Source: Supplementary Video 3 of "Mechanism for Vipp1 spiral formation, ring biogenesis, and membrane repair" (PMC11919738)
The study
The authors purify Vipp1 of the cyanobacterium Nostoc punctiforme, made in E. coli, add it to artificial lipid membranes and study the polymers it forms using light microscopy, fast atomic force microscopy (F-AFM) and electron microscopy. There are no cells in this assay.

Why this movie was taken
It follows unlabelled Vipp1 on membrane over time. For F-AFM, bilayers of E. coli total lipid extract are laid on mica under buffer and scanned in tapping mode; Vipp1 is injected during imaging (3.5–7 µM). The buffer is probably low salt (0–10 mM NaCl), but this is not stated for this movie. There is no fluorescence: the colour scale appears to show surface height, brighter being taller; no height scale is printed. Single panel. The related figure gives a scan rate of 20 Hz; frames are about 9.3 s apart, and the printed clock runs from 0 to 1404.30 s. No scale bar is visible.

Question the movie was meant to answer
How do the shape and height of Vipp1 assemblies on a membrane change, if at all, over time?

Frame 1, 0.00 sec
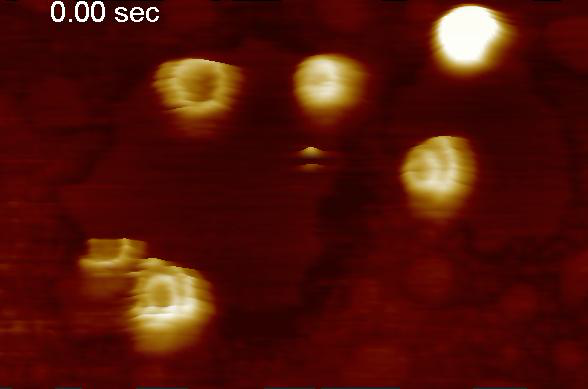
Vipp1 has already built several separate assemblies, and they sit mostly at the margins of smooth membrane patches that otherwise look bare. One larger patch lies among the assemblies and a smaller one beside it, separated by a low strip and rougher ground, so these are probably isolated bilayer patches rather than one continuous sheet. In this study's other F-AFM recordings, polymers also start at the edges of such patches. From other work, Vipp1 monomers pack into curved filaments, as in eukaryotic ESCRT-III (PMC8281802), and an N-terminal amphipathic helix lies partly sunk in the membrane (PMC11919686). In cyanobacteria and chloroplasts, the protein helps build and maintain thylakoids. Here there is only protein, lipid and buffer, with no AAA+ ATPase, so any remodelling must come from the polymer, its membrane contacts and exchange with protein in solution.

The assemblies differ in form. One is an open ring around a lower centre; two others carry curved inner ridges, which could be nested rings or turns of a spiral. A low, partial structure abuts one of these, and another assembly stands so tall that its top shows no detail. These could be stages of one pathway or separate forms, and a single frame cannot decide. A small object between them, caught in only a few scan lines, is probably a particle binding briefly or moving.

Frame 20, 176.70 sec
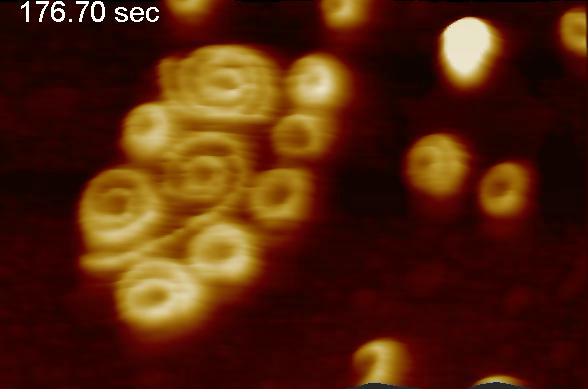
Vipp1 is now assembling rapidly, turning a few scattered structures into a crowded cluster of rings and multi-turn assemblies whose footprint roughly triples by 177 s. Growth starts from the polymers at the patch margin: loose strands appear beside the lower assembly from 9 s, and a hollow ring forms next to it by 46 s. That ring breaks into streaks at 56–65 s and is whole again by 74 s, while the upper open ring alternates between a ring and strands drawn toward its neighbour. These young filaments are probably weakly held and moved by the tip. By 121 s most of the area holds stable curved polymers, suggesting that growth and neighbour contacts anchor them. Away from the cluster, an isolated arc becomes a closed ring between about 84 and 102 s, so filaments can curl up without a pre-existing ring; a hook now visible at the lower edge may be doing the same.

The upper open ring gains turns and widens, and the large hollow left-edge ring gains an inner ring. Simple rings can therefore become multi-turn forms, though whether these are spirals or nested rings remains unclear. Filaments also run between assemblies. The ridged isolated assembly and the tall one change little. The cluster closely fills the larger smooth patch seen at the start, so bilayer edges probably confine it.

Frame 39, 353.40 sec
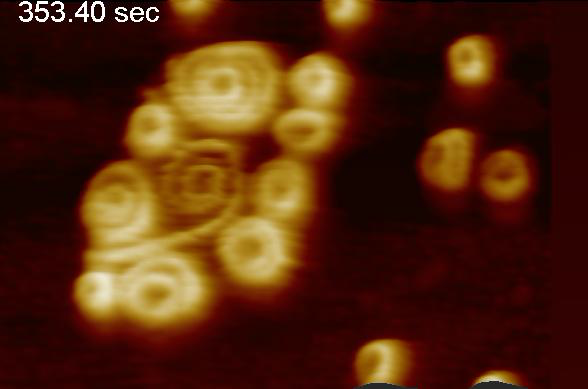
Vipp1 now grows more slowly, with the cluster's footprint rising only about 10%, and mainly remodels what it has built, as expected if its membrane patch is nearly full. One clear addition appears at the lower-left edge: streaky protein at 251–260 s becomes a compact ring by 270–279 s and stands taller by 353 s, again suggesting that loose filaments curl and settle. The neighbouring ring gains a distinct extra turn, while the large upper assembly becomes more tightly filled around its small central opening.

The central assembly stays lower than the rings around it, and its inner turns become squarer, so these filaments are flexible; crowding or tip forces may bend them. The ring below it shifts outward, so membrane-bound polymers can still move.

The tall isolated structure collapses within about 45 s: it is unchanged at 195 s, loses about half of its tallest area by 205 s and is a small ring by about 240 s. So abrupt a start suggests loss of upper layers or a bound aggregate, spontaneously or through tip contact, and the persisting ring suggests a membrane-bound base. The ridged assembly nearby ends with one flattened side, perhaps through partial loss or rearrangement.

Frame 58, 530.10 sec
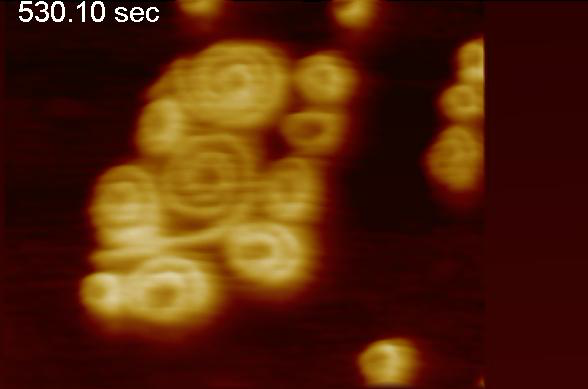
Vipp1 is still nucleating new polymers outside the cluster, so the cluster's slowdown probably reflects lack of space rather than exhausted protein. On the smaller patch, bare membrane among the isolated assemblies fills: a thin arc appears at 372 s, grows into a faint, angular outline by 409 s and widens to a larger curved filament by 428 s. Separate streaks beside it at 419 s become a small ring by 437 s, which then thickens. This again fits loose filaments curling and settling. The larger filament is cut by the edge of the scan, so whether it is an open arc or a closed ring cannot be told. The ridged assembly fills in its flattened side, so that damage or rearrangement was reversible. Its neighbours then leave the shrinking view; they have not disassembled.

Inside the cluster, the central assembly's squared turns become round and closely nested, and it approaches the height of its neighbours to left and right, probably through added subunits and relaxation of bent filaments. The general dimming may be height rescaling. The upper assembly gains filament arcs along its outer left edge, while the lower-right ring broadens and its opening elongates, so packed polymers remain deformable.

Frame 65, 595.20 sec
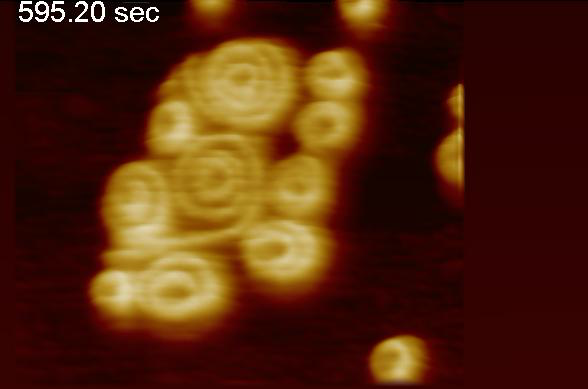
Vipp1 is now mostly refining existing rings, with no clear new nucleation. The clearest change is in the lower of the two small rings at the cluster's upper right. At 530 s it has a flat-topped outline and a wide, elongated opening. It keeps this form until about 558 s, then rounds up, and by 595 s a thick rim surrounds a small central hole. An extra inner turn, tightening of the existing filament or a change in tip contact could each do this, and the frames cannot separate them. Its rim also looks taller, but the whole upper part of the cluster brightens at about 560–570 s while the lower part barely does, so the scan levelling has changed and growth in height cannot be inferred.

The ring below it also becomes rounder with a distinct hole, and the filaments that bridged it to the central assembly are no longer clear, so they may have been absorbed or detached. The large upper assembly now shows more even, circular turns. Rounding is what polymers with a preferred curvature would do as bending strain relaxes, even in a crowded cluster. The long filaments lower in the cluster persist uncurled, perhaps held by their neighbours.

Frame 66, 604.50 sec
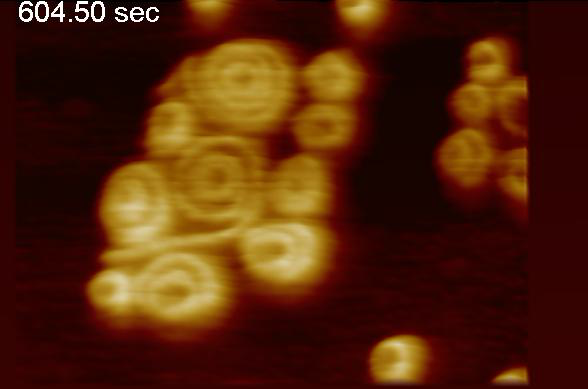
Vipp1 shows no clear growth or loss over these 9 s; the extra structures at the right come from a wider scan, not a burst of nucleation. All fit polymers followed earlier on the smaller patch: the ring left by the tall structure, the small new ring below it, the ridged assembly, and, cut by the scan edge, the larger curved filament and the ring that closed from an arc near 100 s. Their arrangement is kept, so these polymers have stayed where they formed while out of view. The larger filament still has a thin wall around an empty middle, so it has filled in more slowly than its compact neighbours, but the cut hides whether it is closed.

In the cluster, the large multi-turn assemblies and the uncurled filaments hold their form. The lower small ring at the upper right again has a wider, elongated opening, and the ring below it loses its distinct hole. Both changes coincide with the wider scan, which also makes the upper half of the cluster look lower, so flexing polymers or altered levelling and tip contact could explain them.

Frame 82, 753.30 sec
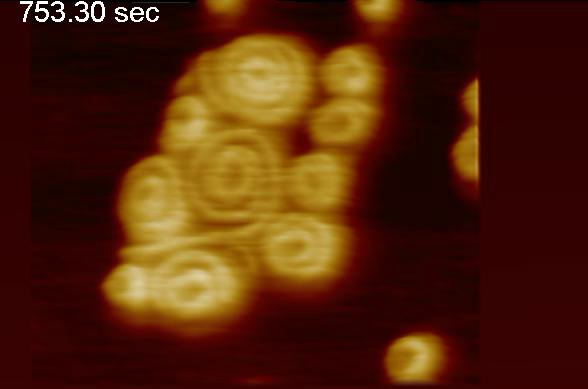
Vipp1 is now mostly maintaining and refining its polymers, with one local addition: low, curved filaments fill part of the gap between the two large rings at the bottom of the cluster. They become visible around 679 s and persist to 753 s, flanking the left ring like partial outer turns. New subunits or shifted filaments could explain them, but either way packed assemblies can still gain turns at their edges where membrane is free.

The lower-right ring's wide opening, drawn out toward one side, narrows overall. It looks small and round at 651 s, is slit-like again at 679 and 716 s, and is a small oval by 753 s, so the ring flexes while it slowly fills or tightens. The ring above it shows a clear hole again by 725 s, but given its earlier fluctuation this may not be a lasting change.

The large multi-turn assemblies and uncurled filaments persist without a disassembly machine, indicating stable polymers. The right-hand group leaves a narrowing scan; it has not disassembled.

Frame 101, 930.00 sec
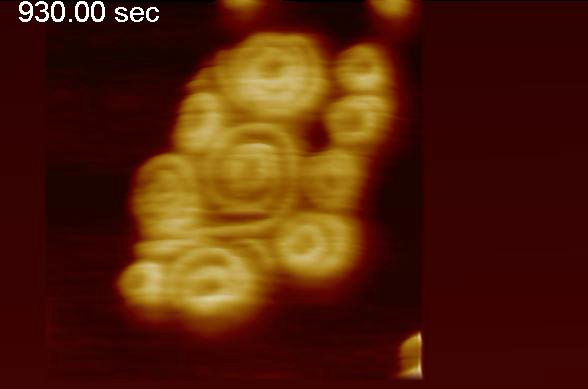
Vipp1 is still rearranging within its existing polymers, with no new nucleation visible. The central assembly changes most: at 753 s its turns form an even nested pattern, but by about 790 s its core stands taller than the turns around it. The core stays most prominent until about 875 s and is lower by 930 s, when a clear groove separates it from an outer turn. Added subunits or inner turns pushed upward, perhaps lifting membrane, could explain the rise; surface height cannot separate them. Once the lowest large assembly, it gained a raised centre without much widening, so height can change independently of size.

The large left-edge ring loses its single clear opening by about 809 s and then keeps several fine inner ridges, probably from added or rearranged inner turns. The ring right of the central assembly becomes more angular and sinks relative to the left-edge assembly on the same scan lines, and its hole is again indistinct, so it may be deformed by its neighbours or losing protein. The uncurled filaments persist, now with a clearer gap above them. These polymers thus remain flexible while the cluster's overall layout holds.

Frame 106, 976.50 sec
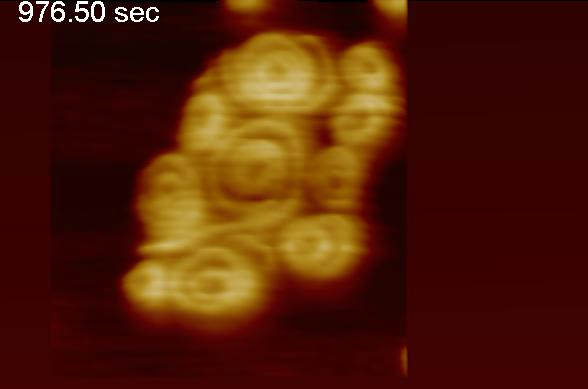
Vipp1 filaments are bending and shifting between assemblies, with no new nucleation visible. The gap between the central assembly and the long filaments below it mostly closes by about 949 s, so that opening was temporary. By 977 s these filaments, nearly straight at 930 s, sweep along the central assembly's lower edge in a shallow curve. They may be wrapping around it as partial outer turns; whether they join its outer turn or only lie against it is unresolved. Either would show that long-uncurled filaments can still bend when neighbours shift.

From about 967 s, a deeper groove separates the central core from its lower outer turn, so the turns seem only loosely coupled and can move apart. The upper large assembly shows separate arcs along its right side, clearest at 977 s, from added or loosened outer turns. The left-edge assembly's small opening comes and goes, as does the hole in the low ring right of centre, so neither shows lasting growth or loss.

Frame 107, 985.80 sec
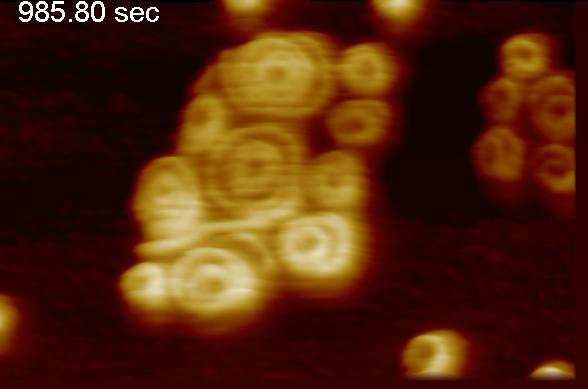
Vipp1 shows no clear growth or loss within the cluster over these 9 s; the scan has widened, so the assemblies at the right are back in view rather than newly formed. They record what happened off screen. The five polymers of the smaller patch keep the arrangement they had at 604 s, but the one that was a thin curved filament cut by the scan edge is now a larger ring with an inner turn around a central hole. If this is the same polymer, it has gained turns without being packed into the main cluster. Whether it also had to close cannot be told, because its far side was hidden before, and its route was not seen.

In the central assembly, the tall core and deep groove give way to more evenly nested turns. Its core had already been sinking since about 900 s, before the scan changed, so part of this is probably real flexing of loosely held turns. The wider scan, however, also makes the upper assemblies look lower and the bottom ones taller, so the sudden height differences are not growth. The long filaments stay along the central assembly's lower edge.

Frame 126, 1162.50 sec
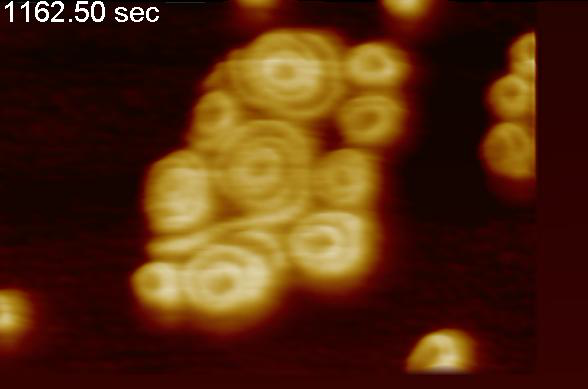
Vipp1 is now refining existing polymers, with no new nucleation or disassembly visible. In the large upper assembly, a core that was level with its surroundings starts to stand out around 1042 s. By 1163 s it is a taller ring around the central hole, encircled by lower, distinct turns. Inner turns may have gained protein or been pushed upward, but a similar raised core in the central assembly proved reversible, so this may not last. That assembly keeps its evenly nested turns.

The left-edge assembly changes later: its uneven ridges persist to about 1107 s, then by 1135 s it is compact and rounded, and a gap opens between it, the central assembly and the long filaments below. Those filaments resolve into separate strands on the left while still running along the central assembly's lower edge on the right, which suggests bundled polymers that can part locally.

In the right-hand group, the small ring gains a rounder outline and clearer hole by about 1079 s, consistent with relaxation toward its preferred curvature. Its neighbours leave the narrowing scan.

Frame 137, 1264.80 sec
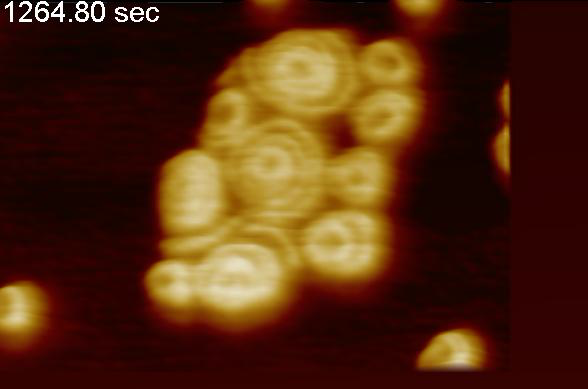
Vipp1 is still reorganising the inner turns of existing polymers, with no new nucleation or clear disassembly visible. The lower large assembly changes most, and late: its deep central hole becomes shallower from about 1228 s, its core rises by 1246 s, and by 1265 s a tall, nearly filled top leaves only a faint opening. Its width changes little, so subunits may have been added inside or inner turns pushed upward. The central assembly's core also rises above its outer turns over the last minute or so, and the upper assembly's core stands out at least as strongly as before. Three multi-turn polymers thus lift their centres together, which fits inner turns being squeezed as polymers stay packed, though a shared change in tip contact could contribute.

The left-edge assembly stays compact and gains straighter sides without regaining a clear hole. This could reflect inward filling and pressure from its neighbours, though neither is measured here.

The gap beside the long filaments narrows again, and several fine strands now lie between the central and lower assemblies. These bundled filaments therefore remain mobile while the packed polymers hold their places. The right-hand group is leaving the narrowing scan.

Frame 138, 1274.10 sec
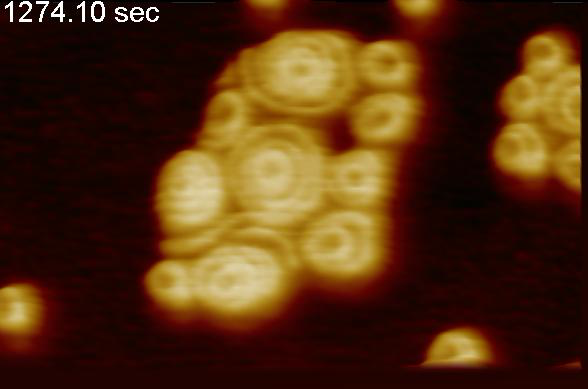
Vipp1 shows no clear net growth or loss in the cluster over these 9 s. The scan has widened, so the group on the smaller patch is back in view, not newly assembled. Its members keep their places: the small ring left by the tall structure at the top, the small new ring and the ridged assembly below it, and, cut by the scan edge, the multi-turn polymer and the ring that closed from an arc near 100 s. The multi-turn polymer has kept its turns since 986 s, which supports a stable form.

In the cluster, the lower large assembly still has a nearly filled, raised core with only a small, shallow opening, although its turns look more even. The central assembly's core stays raised. The left-edge assembly's straight sides round into an oval, and the lower-right ring again shows a groove between its inner and outer turns. Because these shape changes appear in the same frame as the wider scan, flexing of loosely coupled turns cannot be separated from changed levelling or tip contact. The long filaments stay in place.

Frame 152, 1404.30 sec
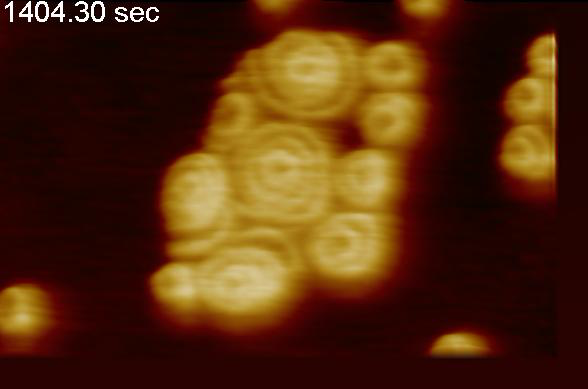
Vipp1 ends the movie with its cluster intact and no clear new nucleation or disassembly, still shifting turns within existing polymers. The central assembly's core rises to a peak at about 1350–1358 s and then sinks over the next 30 s; at 1404 s fine, closely nested turns surround a small centre, with squarer outer turns. The whole image dims at about 1367 s, probably by height rescaling, but the core keeps sinking relative to its own outer turns afterwards, so the turns probably levelled, although protein loss cannot be excluded. The upper assembly's core also becomes less prominent. The lower assembly instead stays nearly filled, with a raised core and a shallow, off-centre opening that is only briefly clearer at about 1367 s, so its inward filling has lasted more than two minutes.

The long filaments now seem to divide between neighbours: the left strands curve around the base of the left-edge assembly, while others arch over the lower one. This fits flexible filaments being recruited as partial outer turns, but their connections are unresolved. The group on the smaller patch is leaving the narrowing scan.

Across the movie, Vipp1 filaments curled into rings, and some rings became lasting multi-turn polymers. Core height rose and fell in some assemblies without a disassembly machine. Whether the turns here are spirals or nested rings remains unresolved, but in another F-AFM recording of this study filaments wind from a patch edge into continuous spirals.

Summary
Purified Vipp1 builds curved filaments on patches of lipid bilayer, and its polymer contacts and membrane binding must drive the remodelling, because no cells or disassembly ATPase are present. At 0 s a few rings and ridged assemblies sat mostly at the margins of two smooth patches. On the larger patch, loose strands appeared from 9 s and settled into rings by about 121 s, and the cluster's footprint roughly tripled by 177 s. Growth then slowed to about 10% by 353 s and about as much again over the rest of the movie, probably because free membrane ran short, since new polymers still formed on the smaller patch at 372–446 s. From about 530 s the cluster kept its layout while polymers rounded, bent and shifted their turns, and low filaments filled a gap near 679 s. On the smaller patch, a thin curved filament probably matured into a multi-turn polymer between 604 and 986 s, off screen. The central core rose and sank twice, whereas the lower assembly's opening filled and stayed nearly filled. No cluster assembly clearly disassembled, and protein exchange was not visible.

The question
The movie answers this partly. Shape clearly changes: streaks and arcs curl into rings, and some rings become multi-turn polymers (0–177 s, then 353 s). Between 530 and 1404 s, the left-edge and lower assemblies largely lose their wide openings, while the lower-right opening narrows with fluctuations. Relative height also changes within assemblies: the tall isolated structure starts to collapse abruptly at 195–205 s, the central core rises by about 790 s, sinks by about 950 s, rises again to about 1358 s and sinks by 1404 s, and the lower core rises by 1265 s and stays raised. Absolute heights and any steady height trend cannot be read, because there is no height scale, the display probably rescales, and each change of scan width (604, 986, 1274 s) shifts the apparent height of the upper assemblies against the lower ones. Spirals and nested rings also remain indistinguishable here, although another F-AFM recording of this study shows filaments winding into spirals.

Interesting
First, the central core rises and sinks without an ATPase, over minutes and not only when the scan changes. Turns may be loosely coupled and slide, perhaps lifting membrane. In eukaryotic ESCRT-III, Snf7 spirals store bending energy and buckle on soft supports (PMC9023468), so Vipp1 turns may be similarly strained. I have moderate confidence in the change and low confidence in the cause, since tip contact could contribute; varying tip force and comparing trace with retrace scans would test it.

Second, the cluster closely fills the larger smooth patch visible at 0 s, and the earliest assemblies lie at its margin. Patch edges probably favour nucleation and confine growth, as polymers in this study's other F-AFM recordings also start at the edges of isolated bilayer patches. I am fairly confident about the overlap, moderately about the cause. Patterned bilayers with defined edges or lipid composition would test it.

Third, long filaments stay uncurled for minutes beside tightly curved polymers, then bend along the central assembly (977 s) and seem to divide between neighbours (1404 s). Crowding may delay curling, and neighbours may recruit them as outer turns. The bending is fairly secure, recruitment uncertain; higher-resolution F-AFM at lower Vipp1 density could trace filament ends and separate spirals from rings.

